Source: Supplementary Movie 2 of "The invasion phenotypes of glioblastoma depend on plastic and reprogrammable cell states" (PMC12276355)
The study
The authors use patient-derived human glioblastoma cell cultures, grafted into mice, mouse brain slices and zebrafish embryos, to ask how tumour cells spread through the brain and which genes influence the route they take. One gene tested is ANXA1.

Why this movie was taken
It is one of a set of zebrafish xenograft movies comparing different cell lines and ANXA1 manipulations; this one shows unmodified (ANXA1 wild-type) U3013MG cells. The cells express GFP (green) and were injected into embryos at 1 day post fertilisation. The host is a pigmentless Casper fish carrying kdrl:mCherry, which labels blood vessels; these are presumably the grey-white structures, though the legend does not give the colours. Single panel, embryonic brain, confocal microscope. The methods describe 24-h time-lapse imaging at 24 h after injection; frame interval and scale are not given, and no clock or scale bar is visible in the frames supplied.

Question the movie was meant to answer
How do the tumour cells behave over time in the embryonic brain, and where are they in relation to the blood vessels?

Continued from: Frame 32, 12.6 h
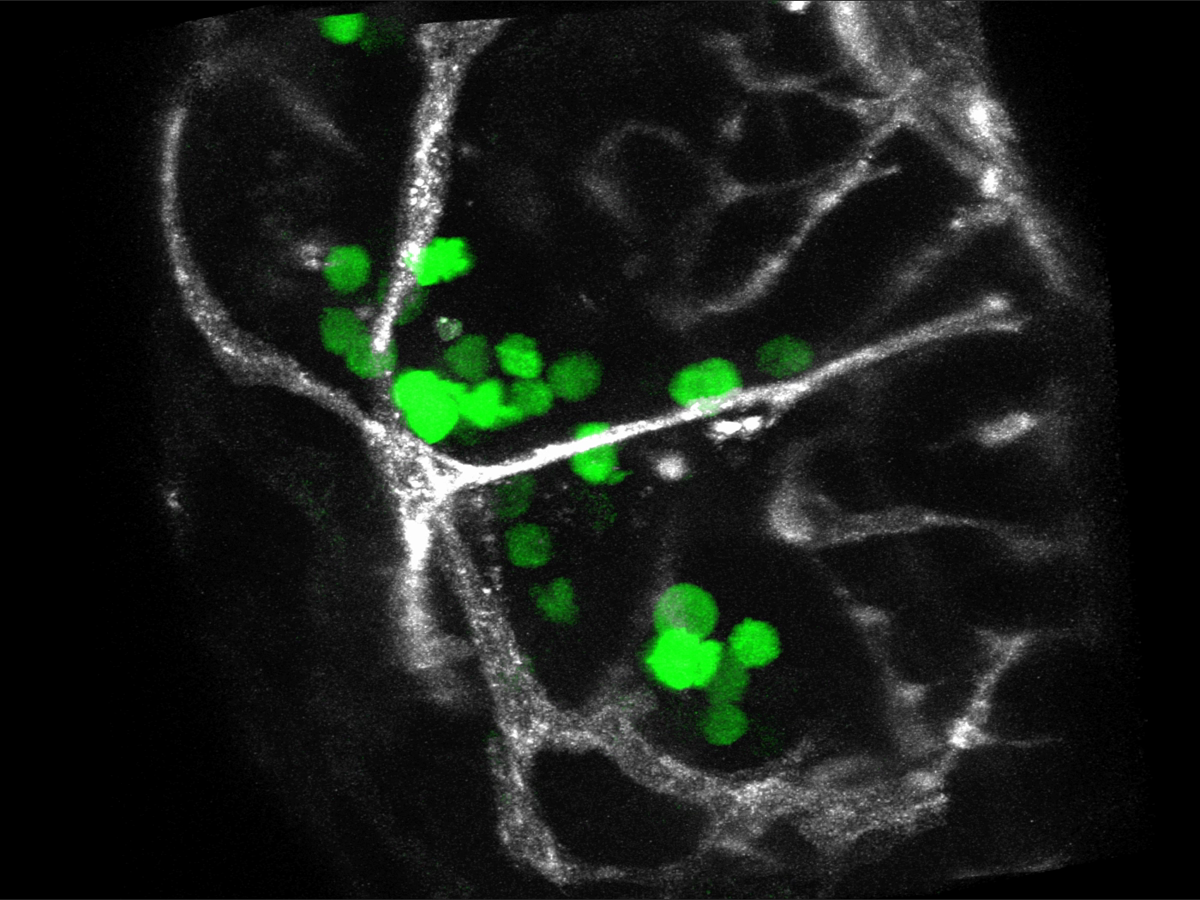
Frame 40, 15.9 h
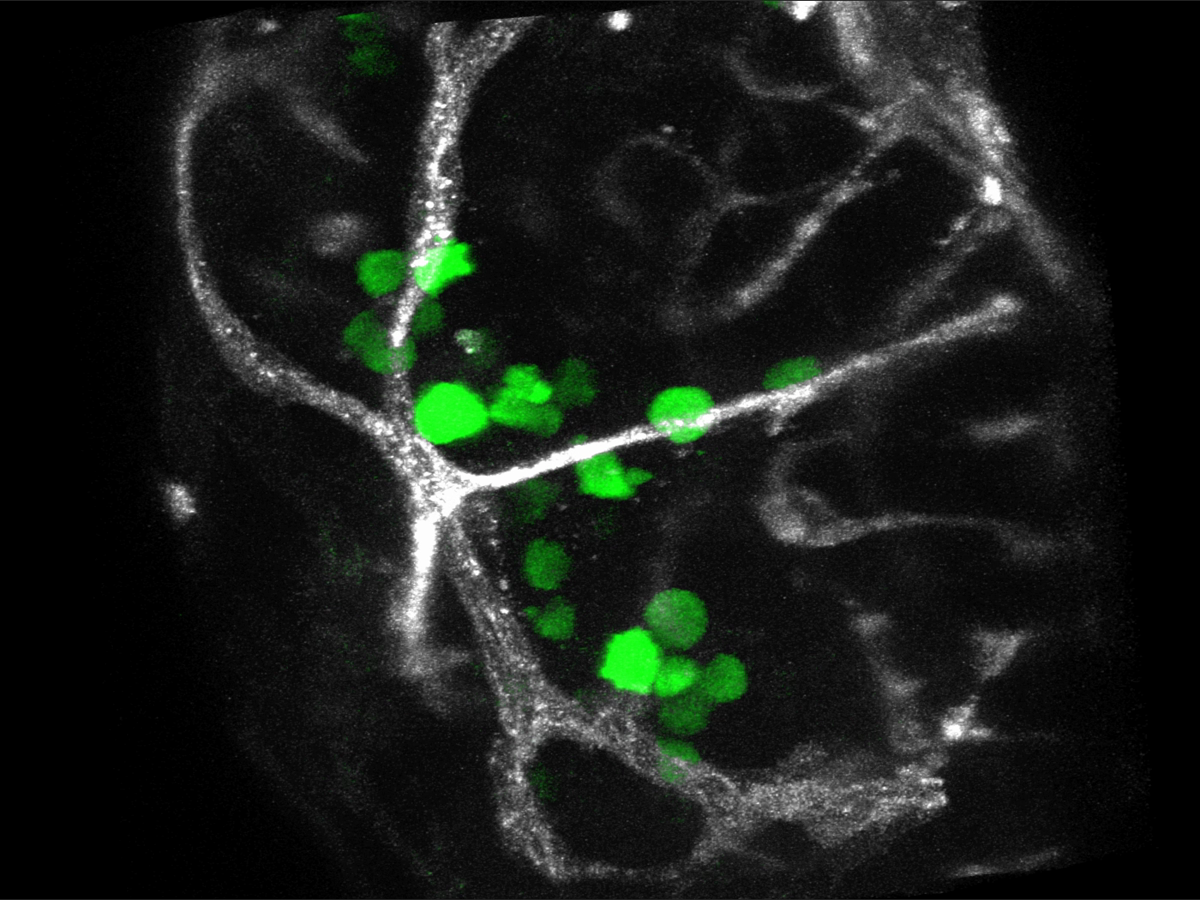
The tumour cells become more mobile, some toward vessels and some away, so there is still no common vessel-directed route. The cell on the straight vessel lengthens its lobe into the tissue and, by 15.5 h, its body follows, leaving the vessel line. This protrusion seems to find enough anchorage to pull the body, unlike earlier probing. The flattened cell slips about a third of its diameter toward the junction, rounds up and overlaps the vessel, which argues against a firm spread contact.

The packed group rearranges: its brightest cell slides round its large, dim neighbour to the side facing the main vessel, leaving a smaller bright cell clearly separate, while its lowest cell comes to overlap the lower vessel from about 14.2 h. Crawling or fluid flow could do this. Near the junction, the bridge between the large bright cell and its neighbours narrows to a thread by 15.9 h. The dim cell beside the granular body loses more than half its GFP signal while the pair below the junction stays steady, so it is fading or sinking out of depth.

The phagocyte runs outward along the straight vessel by 13.0 h, covering over three cell diameters in 0.4 h, doubles back, runs out again and is lost from view after 13.8 h.

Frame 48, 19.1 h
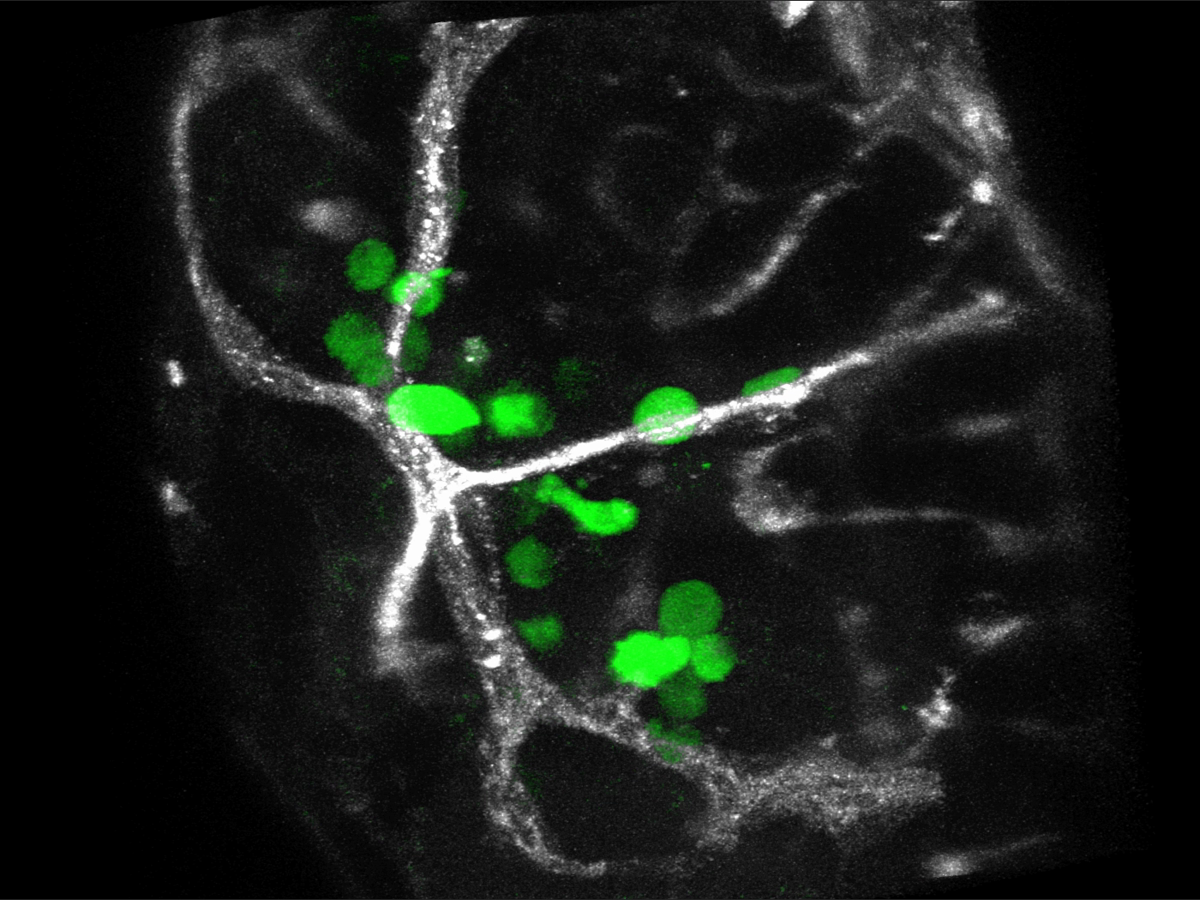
Two tumour cells near the vessel junction become strongly polarised, but take opposite routes. The cell that left the straight vessel shortens its tissue-facing lobe to a blunt knob by 16.7 h, so its anchorage was at best temporary. From 17.1 h it extends a process back toward the junction, blebs, and by 19.1 h is a dumbbell, its body farther into the tissue and a narrow neck leading to a knob near the wall. Actomyosin contraction probably drives this squeezing. The large bright cell instead parts from its neighbours by 17.9 h and elongates until one end overlaps the junction vessel, while those neighbours slide over one another.

Along the upper vessel, the star-shaped cell abruptly compacts between 17.5 and 17.9 h and shifts across the vessel, keeping a thin tail. Below it, an elongated profile, probably two cells pressed together, settles against the vessel base, with a dim cell on the other side. The outermost cell on the straight vessel narrows to a strip along the wall, either flattening or partly passing under it. Vessel association is increasing, without sustained migration along walls.

Host cells are visible near the tumour again: pale material touches a dim scalloped cell at 17.1 and 18.3-18.7 h, and bright bodies lie on the main vessel at 19.1 h. The tumour cell remains.

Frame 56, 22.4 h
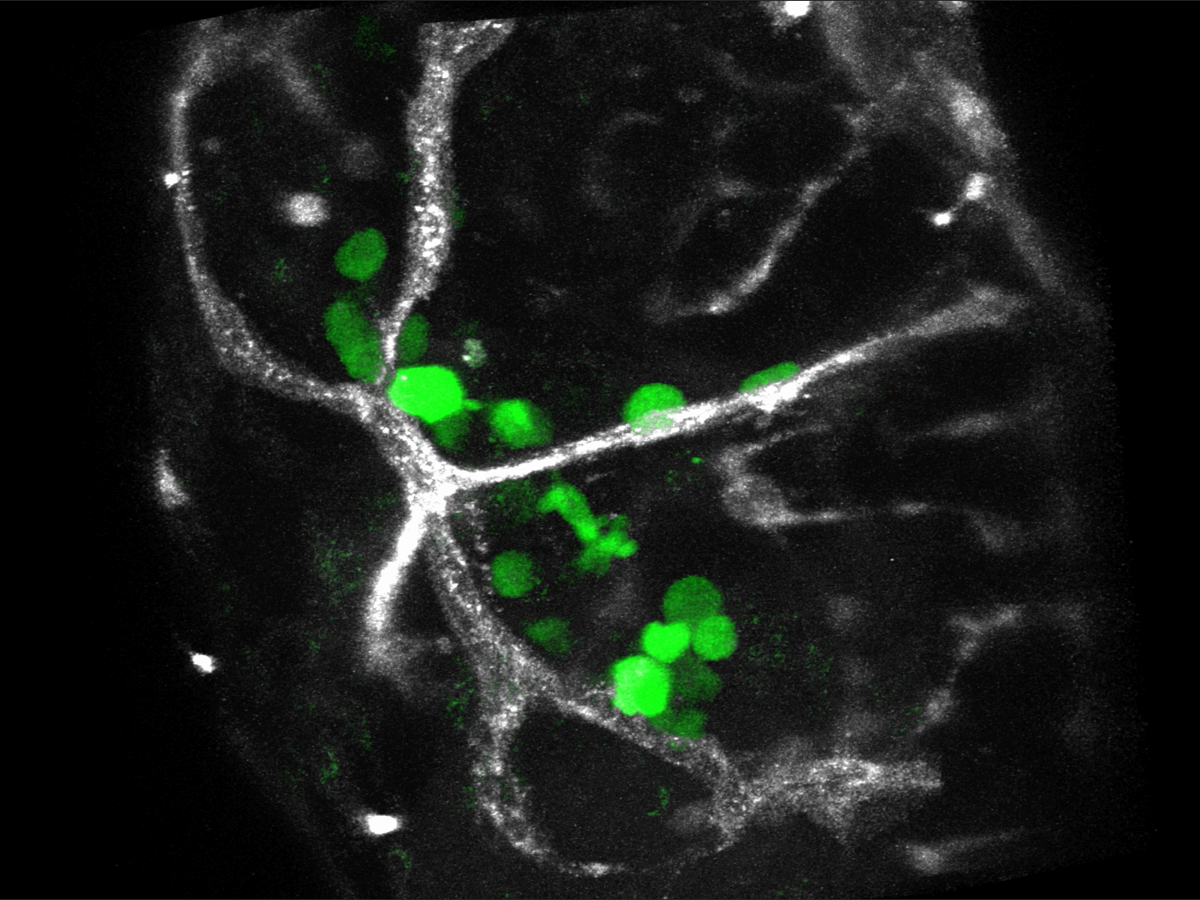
One tumour cell on the upper vessel is lost while others reshape without advancing along walls. The formerly star-shaped cell, already shrinking, keeps its place on the vessel, but its bright area falls by roughly two thirds between 19.5 and 19.9 h, leaves a dim sliver and tiny fluorescent fragments at 20.3 h, and is gone by 20.7 h. This piecemeal loss fits breakdown better than a sudden entry into the bloodstream; a move out of depth is also possible. No bright phagocyte covers it, though a small pale body lies beside it.

The dumbbell cell shifts its bulk back toward the vessel-side knob by 19.5 h, then becomes a lumpy rod with short branches at its tissue-facing end. Two ends probably compete, with contraction driving blebs but little net travel.

In the packed group, the two bright cells that were distinct at 14-15 h and then pressed together part again by 20.3 h, so no division is needed; the larger reaches the lower vessel's edge. The bright junction cell rounds up with a thin spike pointing away from the vessel. The elongated profile stays in the angle at the upper vessel's base. The bright host cells leave the main vessel and lie in the outer tissue from about 20.7 h.

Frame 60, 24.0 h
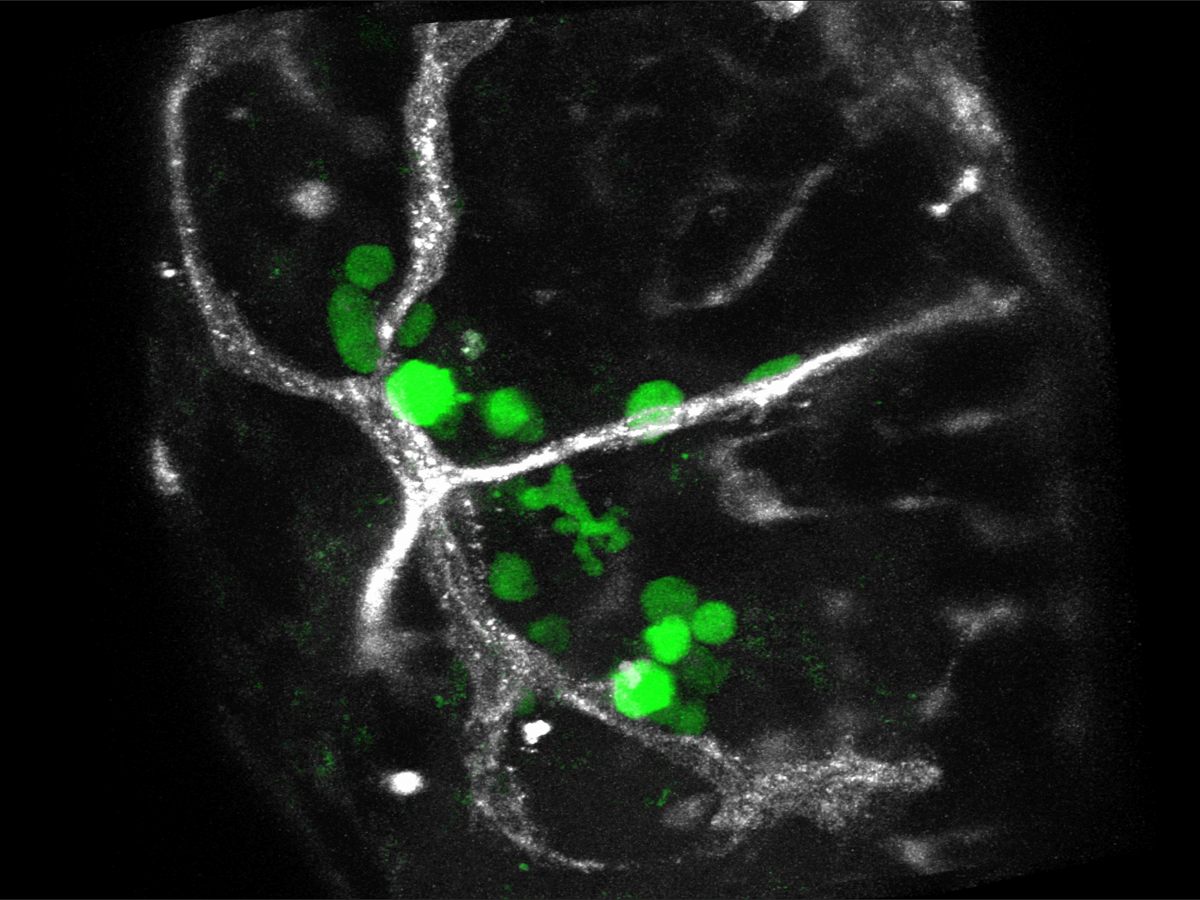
One tumour cell keeps remodelling its protrusions while most others hold position. The former dumbbell cell gathers its bulk into a compact mass at its tissue-facing end by 23.6 h, then spreads again into several blunt branches at both ends by 24.0 h. A vessel-side branch, first a small knob at 22.8 h, persists and now points toward the straight vessel without clearly touching it. Repeated actin-driven extension and contractile withdrawal without anchorage would explain so much shape change with so little travel.

The junction cell keeps its short spike, and the outermost straight-vessel cell remains a strip along the wall. At the upper vessel's base, an elongated profile and a smaller cell, about 1.8 times longer than wide, hold places on either side of the vessel. Contact with vessels has proved easier to detect than migration along them. The lower cell of the dim pair is now much fainter than its neighbour.

A bright, compact host cell, probably a phagocyte, moves in from the outer tissue and crosses the line of the main vessel into the loop below the lower vessel between 23.6 and 24.0 h. A separate pale patch appears over the large cell at the lower vessel's edge at 24.0 h; this could be host-cell contact, uptaken material or overlap in depth.

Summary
U3013MG cells lie among the vessels of a living embryonic brain, where movement would require them to coordinate actin-driven protrusion, anchorage and actomyosin contraction. Most stay round, with loose, changeable contacts. Between 2.0 and 3.7 h one dim cell passes over or under the main vessel. Another travels from the packed group from 4.9 h and reaches the main vessel by 9.4 h. From 2.0 to 8.5 h cells near the junction form forks, fingers or a thread onto the wall, lost by 10.2 h, probably for lack of anchorage. At 12.6-15.9 h one cell leaves the straight vessel behind a tissue-facing lobe, then cycles through a dumbbell, a lumpy rod and a branched form by 24.0 h, with little net travel. The packed group rearranges, and one of its cells reaches the lower vessel's edge. By 19.1 h another lies as a strip along the straight vessel and stays. Vacuolated host cells, probably phagocytes, patrol until 13.8 h and are seen again from 17.1 h. Several tumour cells lose their signal: the one that reached the main vessel by 11.4 h, dim cells near the junction, and an upper-vessel cell by 20.7 h. No division is seen.

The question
The movie answers partly. These cells remain largely round and local for 24 h, with protrusions in a minority. At 0.0 and 3.7 h overlap with vessels is mostly by round cells; at 24.0 h one lies along the straight vessel, an elongated profile and a smaller elongated cell flank the base of the upper vessel, a bright cell sits at the junction, and the branched cell is in tissue. Association with vessels therefore becomes closer and longer-lasting in some cells, but I saw no sustained migration along walls. Unresolved depth prevents proof of attachment. The knockout movie shows one other fish, with differently placed cells and different image processing, so the pair cannot show what ANXA1 contributes.

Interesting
One cell branches repeatedly while its neighbours stay round (15.9-24.0 h). It may differ in cell state or have found more adhesive matrix. The difference is clear, its cause unknown. Imaging F-actin, myosin and matrix, with contractility inhibition, would test this.

The presumed phagocytes cross tumour cells repeatedly without visible uptake. In other work, zebrafish microglia contacted human U87 and U251 glioblastoma cells without engulfing them (PMC5124743). Yet here one cell covered at 8.5 h faded by 11.4 h, and another touched by pale host material at 17.1-18.7 h dimmed by 24.0 h, while a nearby cell kept its signal. Other cells faded without visible contact, so a link is only possible. Host-cell identity is moderately certain; the bright signal could be autofluorescence or ingested mCherry. An mpeg1 reporter, a death marker and macrophage depletion would help.

The outer vessel loops lose about half their brightness, mostly between 8.5 and 12.6 h, while the straight vessel stays as bright; the upper vessel measures about 15-30% wider late on. This could be pruning with flow redistribution, but peripheral vessels also drop out of the knockout movie, which makes a change in depth or imaging likely. Full-depth stacks, flow imaging and uninjected siblings would decide.

